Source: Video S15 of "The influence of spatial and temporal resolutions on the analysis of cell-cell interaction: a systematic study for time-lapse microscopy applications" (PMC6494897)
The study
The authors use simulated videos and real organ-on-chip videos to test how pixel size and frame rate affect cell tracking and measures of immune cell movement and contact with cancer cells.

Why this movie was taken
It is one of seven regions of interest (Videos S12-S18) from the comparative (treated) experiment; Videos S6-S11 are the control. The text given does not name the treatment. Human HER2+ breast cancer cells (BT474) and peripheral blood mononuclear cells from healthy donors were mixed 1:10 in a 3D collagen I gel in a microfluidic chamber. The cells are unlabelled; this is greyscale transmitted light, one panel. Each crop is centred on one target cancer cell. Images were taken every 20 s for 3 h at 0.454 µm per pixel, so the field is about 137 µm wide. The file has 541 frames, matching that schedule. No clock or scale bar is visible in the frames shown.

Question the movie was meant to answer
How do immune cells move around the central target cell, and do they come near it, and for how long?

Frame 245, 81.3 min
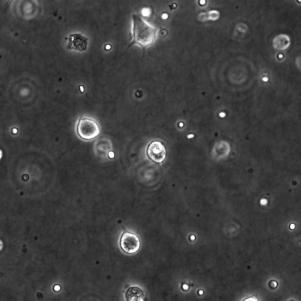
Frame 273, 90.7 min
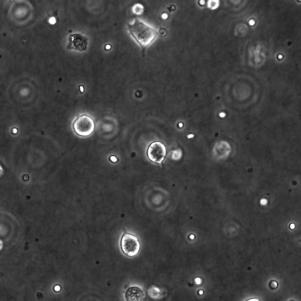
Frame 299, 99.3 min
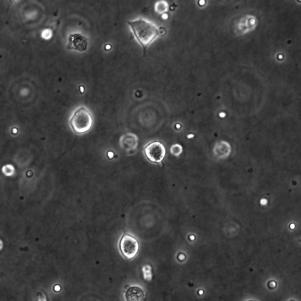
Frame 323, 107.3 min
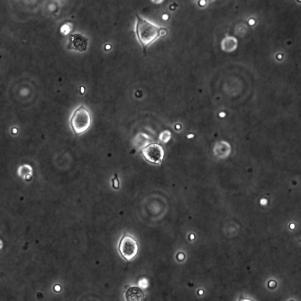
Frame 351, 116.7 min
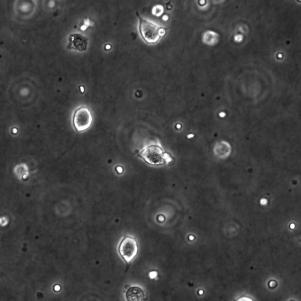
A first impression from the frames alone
Immune cells pass through the target's outline while staying in near-target focus, which keeps brief cell-in-cell entry open. Frames: at about 80-84 min and 164-167 min a visitor overlaps the rim, bright structure fills the target's interior, and a body reappears outside on another side while the interior turns granular again. A slower passage probably runs from about 112 to 126 min. Inference: a cell of about 5 µm passing wholly above or below a 9-10 µm target should blur into rings, as other off-plane cells here do. In the 81.3 and 82.0 min frames the structure inside the outline is crisp, and the target does not look wider. This fits either extreme flattening between target and collagen or a short visit inside the cell. Established knowledge: live lymphocyte entry and exit (emperipolesis) exists, but one focal plane cannot show it.

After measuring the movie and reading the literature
Immune cells crossing a tumour cell, probably outside
Immune cells cross the outline of cancer cells and come back out within minutes (7 complete crossings in 4 of 6 movies), most likely passing just above or below them, but this single-plane film cannot show whether any of them went inside.

The test that would decide this, a z-stack with membrane dyes, does not exist for these movies, and my best attempt at a substitute failed. I added pictures of free immune cells to the empty target and matched the passage frames at correlation 0.86-0.91. When challenged, replacing the target's pixels did as well or better in 4 of 7 frames, and random patches reached 0.78-0.93. That comparison cannot tell overlap from entry.

What is seen is clear. In S15 an immune cell meets the lower right rim of the central cancer cell, lies over its interior and leaves at the upper right (frames 239-256); later another goes from top to bottom (491-505). Interior brightness doubles and returns to baseline. The slower passage at 112-126 min is not confirmed. Over six movies I count 7 complete crossings: S15 (2), S12 (3), S14 (1) and control S6 (1, over a neighbouring cancer cell). Three more are incomplete, one in S12 and two in S16. None crossed the central targets of controls S6 and S8, but few visitors came near them, so nothing follows about treatment.

Where the visitor was in height is inferred. Overlap outside the cell is the most likely reading, about 80%. The S14 visitor is blurred before and after crossing, and the S6 visitor blurs before it. The target does not swell in either S15 event, and the visitors do not slow. The first reader's rule, that a cell above or below must blur, is weakened: a cell over a debris particle too small to hold it, and one at the edge of a dead cell, stay crisp. Those are two examples at smaller offsets.

Some measurements go the other way. The S15 visitors were near focus, sharper than a far off-plane body. The rim dims slightly during the first passage, and up to 7% of it is lost. The outline reads 6% larger after the second, with the visitor touching it. A flattened visitor inside could avoid swelling. Neutrophils cross megakaryocytes in minutes, so speed does not exclude entry. I put entry at about 10%; it is shown in 0 of 7 events.

The source paper's supplement says immune cells "inside the target cells" were masked before detection, and Fig. 6a draws a track over the same S6 neighbour. What remains new is a description of crossings whose time the published contact measure may omit (inference).

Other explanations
Brief true entry and exit: about 10%. For: body within the outline, intact exit, near focus; pixel replacement fits as well as addition; neutrophils cross megakaryocytes in minutes, so speed does not exclude it. Against: no swelling in 2 of 2 S15 events, no visible vacuole, off-plane visitor in S14. A flattened body, or a target stretched in height, could hide swelling.
Strong flattening between target and collagen, outside: about 8%. For: irregular shape on entry, frames 241-243. Not required by the crispness, but not excluded.
Artefact or change inside the target itself: about 2%. Against: approach and exit are continuous in both S15 events and no frames repeat.

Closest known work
Nearest: PMC6494422 (opened, passages): neutrophils pass through megakaryocytes and leave alive, some in a few minutes, shown by membrane stains, confocal z-stacks and EM. Same: quick in-and-out transit. Differs: cell types, and containment is proven there and not here.
PMC5349579 (opened, passages): NK cells inside stellate cells by Giemsa halo, becoming apoptotic; no intact brief passage in what I read.
PMC7654187 (opened, passages): BT474 with Jurkat cells, viability by time-lapse; no crossing described in what I read.
PMC6494897 (source, opened): same movies; overlap masked.
PMC6260552: search abstract only; neutrophils in fixed carcinoma.
Left as new: only the description and timing of crossings in these movies. Searches for lymphocytes crawling over or beneath other cells gave no direct match; crawling beneath stromal cells (pseudoemperipolesis) is recalled, not tested.

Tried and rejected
Withdrawn: superposition as evidence for overlap (null and replacement models fit as well).
Weakened: the rule that a cell above or below must blur; 2 counter-examples at smaller height offsets.
Rejected: 40 s step from duplicated frames.
Not usable: treated versus control frequency (about 5-7 fold more visitor frames in treated).
Not usable: S6 neighbour area, about 1100 to 940-970 px² and then near 990, because its tail retracts.
Misplaced crops in a check were redone; the S15 left-target crop in a check is off-centre (tracker drift) and is not used.

